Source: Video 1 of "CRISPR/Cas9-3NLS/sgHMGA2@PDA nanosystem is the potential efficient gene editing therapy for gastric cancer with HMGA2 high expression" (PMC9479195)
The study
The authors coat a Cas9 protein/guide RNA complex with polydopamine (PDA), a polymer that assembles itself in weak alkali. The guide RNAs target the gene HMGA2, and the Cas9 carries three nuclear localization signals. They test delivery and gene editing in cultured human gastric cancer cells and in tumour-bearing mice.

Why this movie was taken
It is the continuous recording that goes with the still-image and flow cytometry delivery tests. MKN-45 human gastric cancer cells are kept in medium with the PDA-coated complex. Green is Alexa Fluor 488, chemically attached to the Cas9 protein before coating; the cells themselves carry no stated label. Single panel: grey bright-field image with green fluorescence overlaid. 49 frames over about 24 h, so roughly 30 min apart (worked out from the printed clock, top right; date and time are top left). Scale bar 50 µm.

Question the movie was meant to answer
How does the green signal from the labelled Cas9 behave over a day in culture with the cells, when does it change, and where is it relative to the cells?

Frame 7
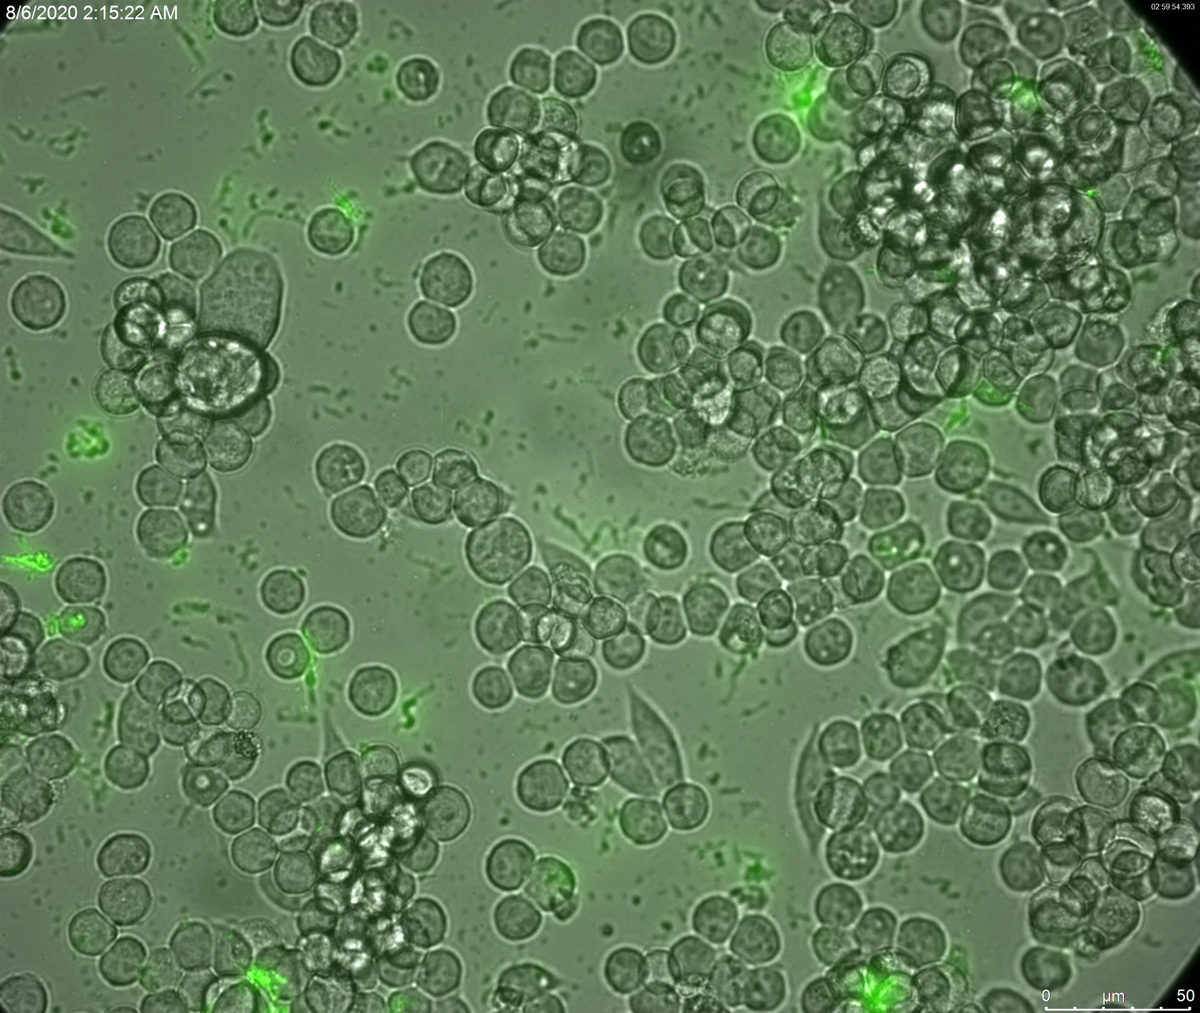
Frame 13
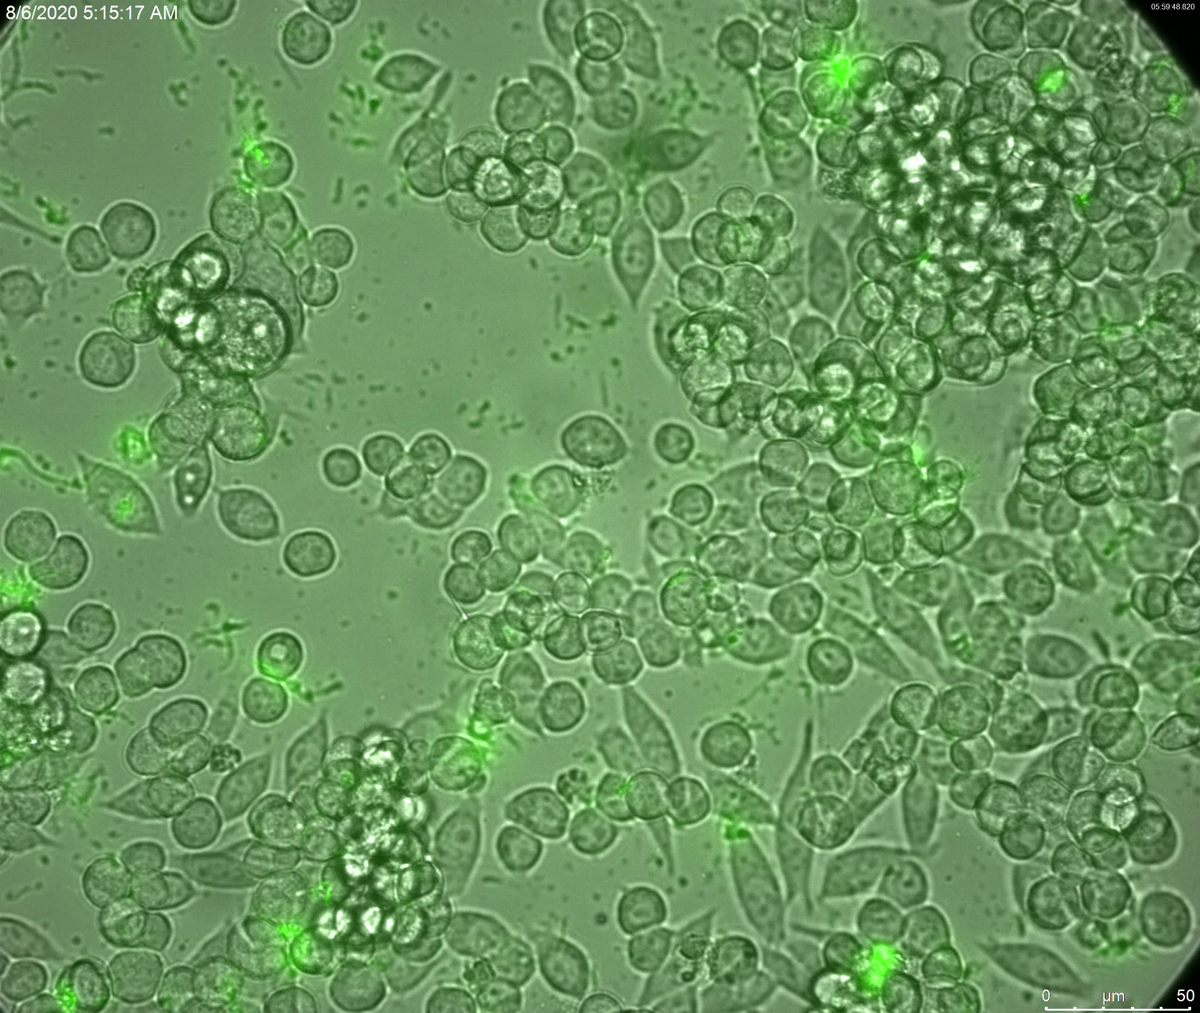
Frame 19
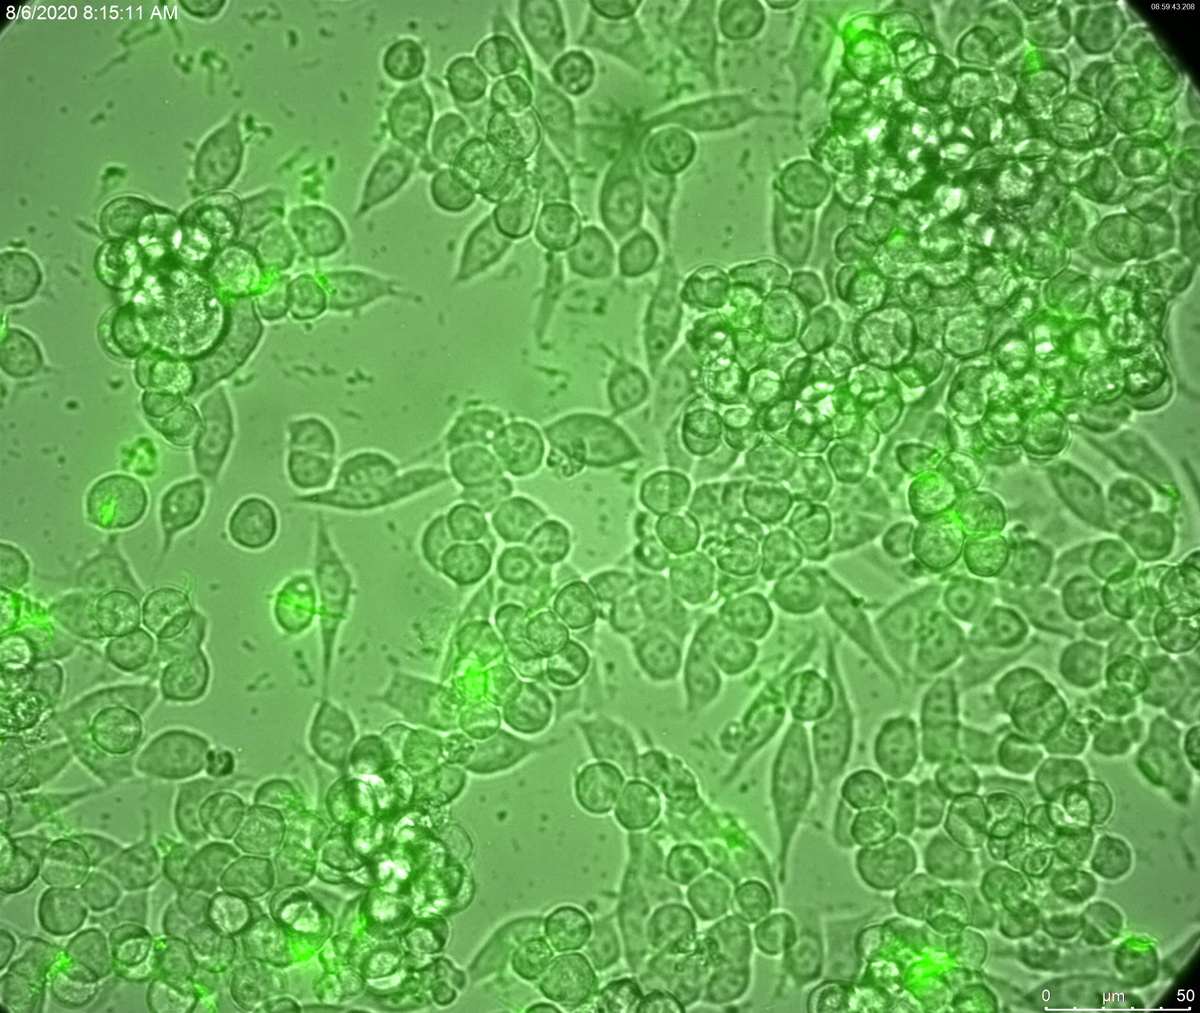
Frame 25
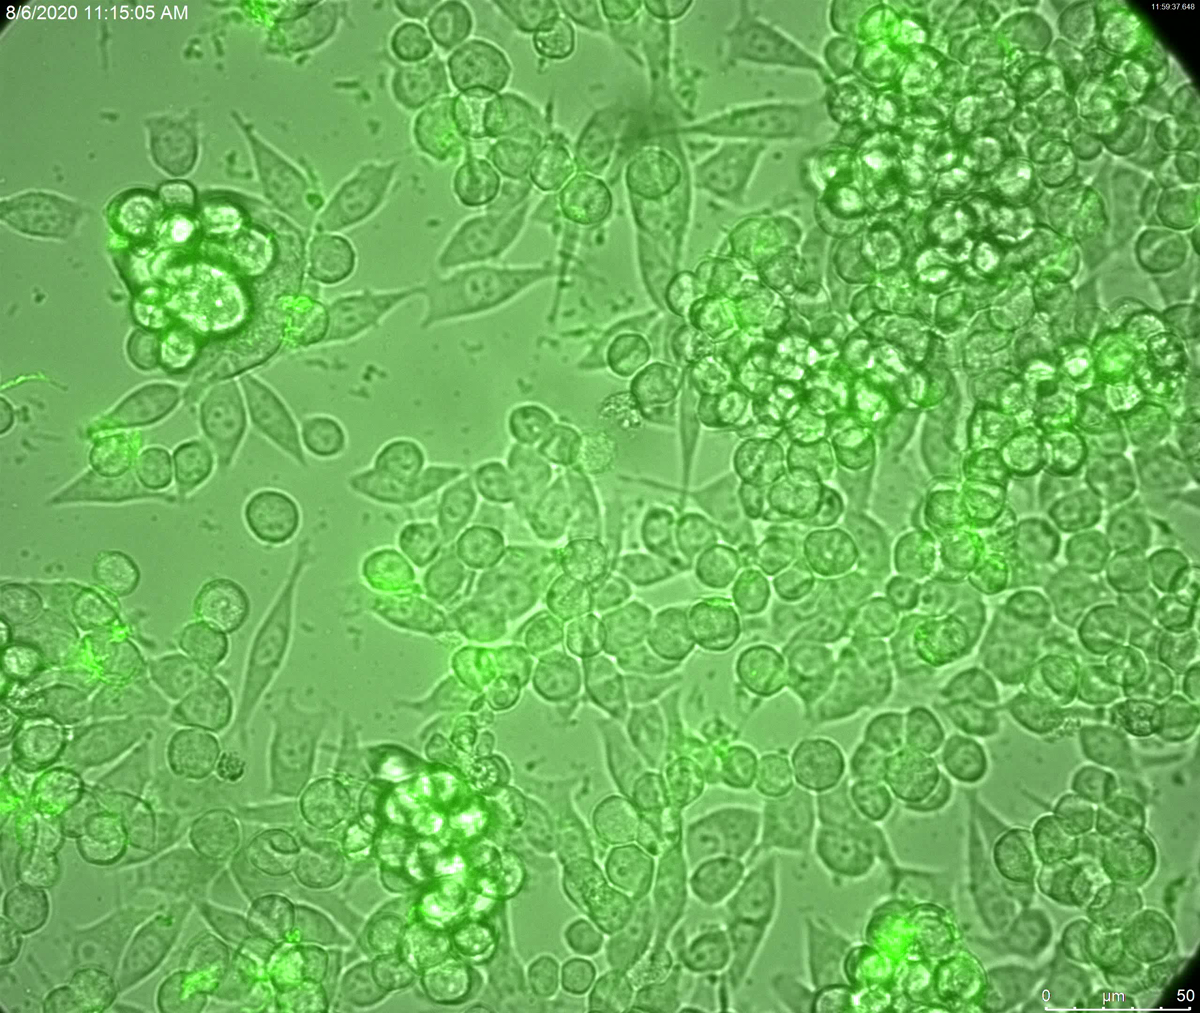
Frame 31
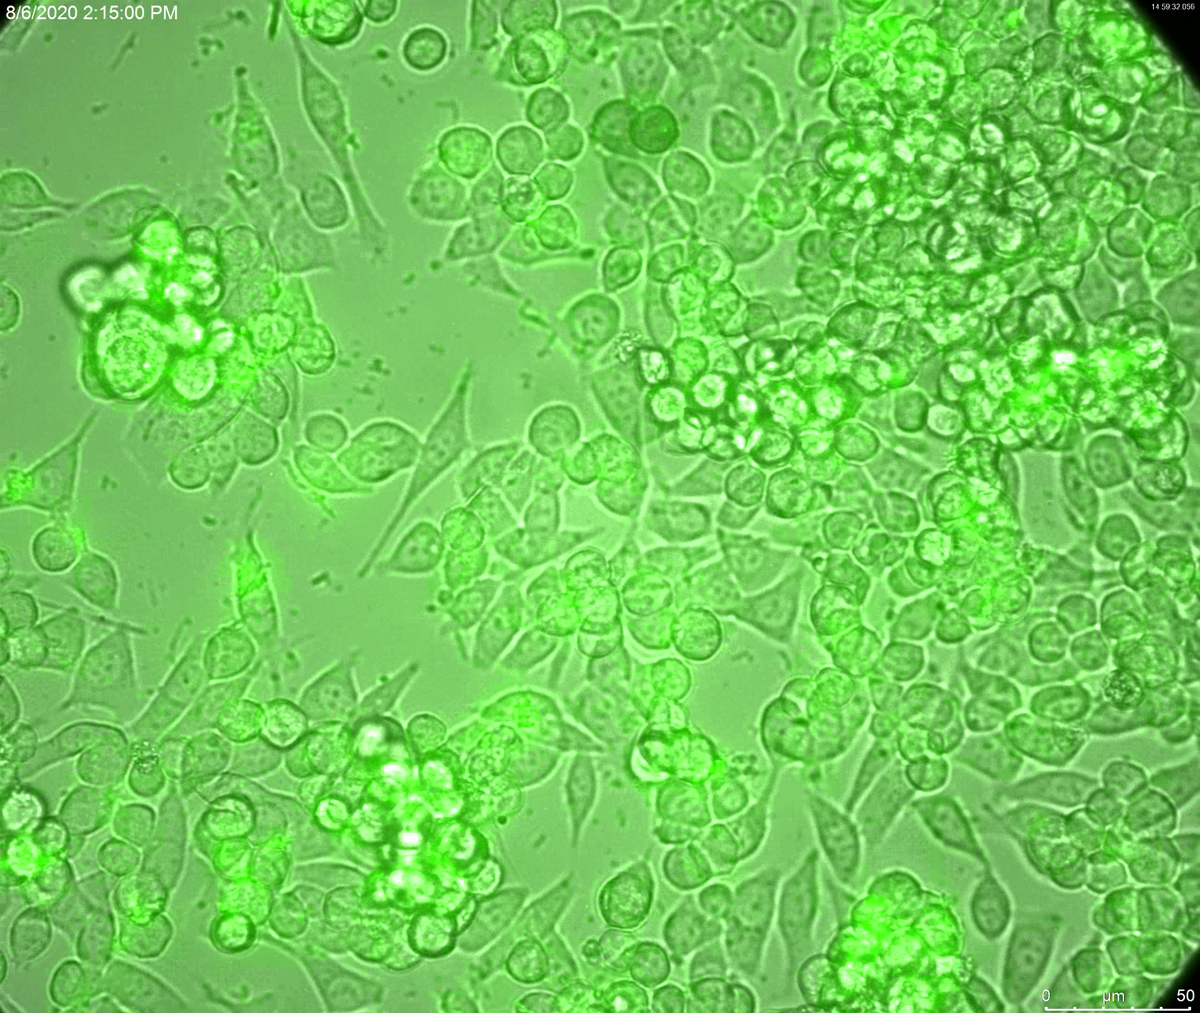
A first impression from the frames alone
Single-cell sequence from an external ragged clump to signal across the whole cell body. Seen: the cell begins beside an elongated, partly dark clump. The clump lies along its edge at frames 10-11. By about frames 16-18 signal covers part of the body, and by frames 21-24 most of the body glows while a dark strand still trails from one side. Inference: this may be a stepwise uptake event, with coat loss relieving dye quenching as cargo spreads. A coating of the membrane, or a clump sitting above the cell and out of focus, would look similar. This is one of the best cells for measuring uptake kinetics because it is isolated.

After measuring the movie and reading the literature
One cell: lasting clump, later cell-wide glow
One cancer cell drags the same green strand of carrier material from the first frame on; the strand does not turn into cell-wide signal, but by about 11 hours a weaker green glow bounded by the cell outline is there as well, and this movie cannot show whether anything was swallowed.

The tests that would prove uptake, an external quencher, z-stacks, a membrane marker and untreated cells, do not exist in this movie. What follows concerns where green light appears, mainly in one cell.

A rounded MKN-45 cell, recognisable by a bright vacuole, was said to pass from an outside clump to signal across its whole body at frames 10-25. The clump is on it from frame 1; it lies over the body in frame 2 and is back at the edge in frame 3. At frames 11-22 the green is a bar of roughly constant length that crosses the cell centre at 18-22 and is off to one side again by 23-24, with its tail outside to frame 22. So the stages are at least partly a cell rolling against an attached strand.

A separate, weaker cell-wide glow does appear. On the side away from the strand, signal drops at the outline by 14-26 units in 4 of 4 frames at 23-26, and by 10 at frame 27. The drop was 2-3 at frames 7-10, and 1 and 7 at frames 11-12, when the strand was at least as bright. Eleven late measurements of clump-free cells gave 0-7. Rising medium alone does not explain this.

Evidence against a wider claim: a second clump-bearing cell is mixed. Its off-clump mean rises from 6 to 26-29, but only 2 of 9 frames after contact exceed the clump-free range, partly because green neighbours lie close. So the glow is clear in 1 of 2 cells. Frames 14-16 of the first cell are intermediate, so the onset is not fixed. Strand brightness covaries with other clumps, and the darkest part of the cell with the medium. Codec refreshes give false steps, and up to a quarter of the cell's green pixels clip.

The paper reads green at 6-8 h, peaking at 24 h, as shell degradation after swallowing. Its release curve, rising at pH 5 from 8 h, makes unquenching possible here but does not test it. Its 0 h still has no green, unlike frame 1 of the movie. Adherent particles passing for uptake is known (PMC3599262).

My reading, about 55%: an attached strand plus a later, weaker, outline-bounded signal. Cause and compartment are untested. The cell is a poor choice for uptake kinetics, because the strand contaminates any whole-cell value.

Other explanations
A. Geometry and haze only: strand above or below the cell, blurred or scattered light, no uptake (about 28%). For: strand moves on and off the body; peak covaries with field-wide contrast; intermediate steps at 14-16; second cell mixed. Against: with the strand at least as bright and off-centre at frames 11-12 the step was 1 and 7, versus 14-26 at 23-26.
B. Stepwise engulfment of this strand with coat loss and spreading, the first reader's inference (about 12%). For: bar widens from frame 14 and the tail is hard to see after frame 24; Fig. 3E acid release. Against: the bar stays bright and distinct while the body brightens, its tail is outside until at least frame 22, and no membrane or depth information exists.
C. Medium rise or display scaling only (about 5%). For: darkest tenth of the cell follows the medium. Against: clump-free cells reach only 5-21 when this cell reaches 33-50; free clumps had peak 14-19 at frames 8-12 and 20 at 21-22, though 30-38 at 13-14.
D. Surface film or surface-open pocket rather than true interior: contained in the best explanation and not separable.

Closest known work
Nearest for the problem: PMC3599262 (passages opened): Trypan Blue and imaging flow cytometry separate adsorbed from internalised silica particles, because whole-cell fluorescence misleads when particles stick. Same ambiguity; different particle, no time-lapse of one clump.
PMC9479195 (opened): same movie and same general claim of green appearing in hours; no persistent attached strand described.
PMC3843813 (passages opened): hydroxyapatite agglomerates sit in macrophage compartments open to the outside; different cell and material.
PMC10510712 (passages opened): 40-200 nm particles on the membrane, most internalised ones within seconds; far smaller and faster.
PMC12430423 (abstract in search only): gold-polydopamine quenches Cy5-DNA; a lead for quenching, not this carrier.
Left as new: only the description of one cell that keeps an attached strand while a weaker outline-bounded glow builds.

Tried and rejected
Contact-switched brightening at frames 10-11: not a clean event; frame 2 reaches 99 with the strand over the body, and peak covaries with contrast elsewhere. Stepwise timing: background steps are codec refreshes. Profile across the strand at frame 16: near symmetric, uninformative. Second cell as full replication: withdrawn; its off-clump mean rises 6 to 26-29 but the outline step is present in few frames. Onset at frames 14-17: withdrawn as a firm time, since haze cannot be excluded. Medium-only explanation: disfavoured by clump-free cells.

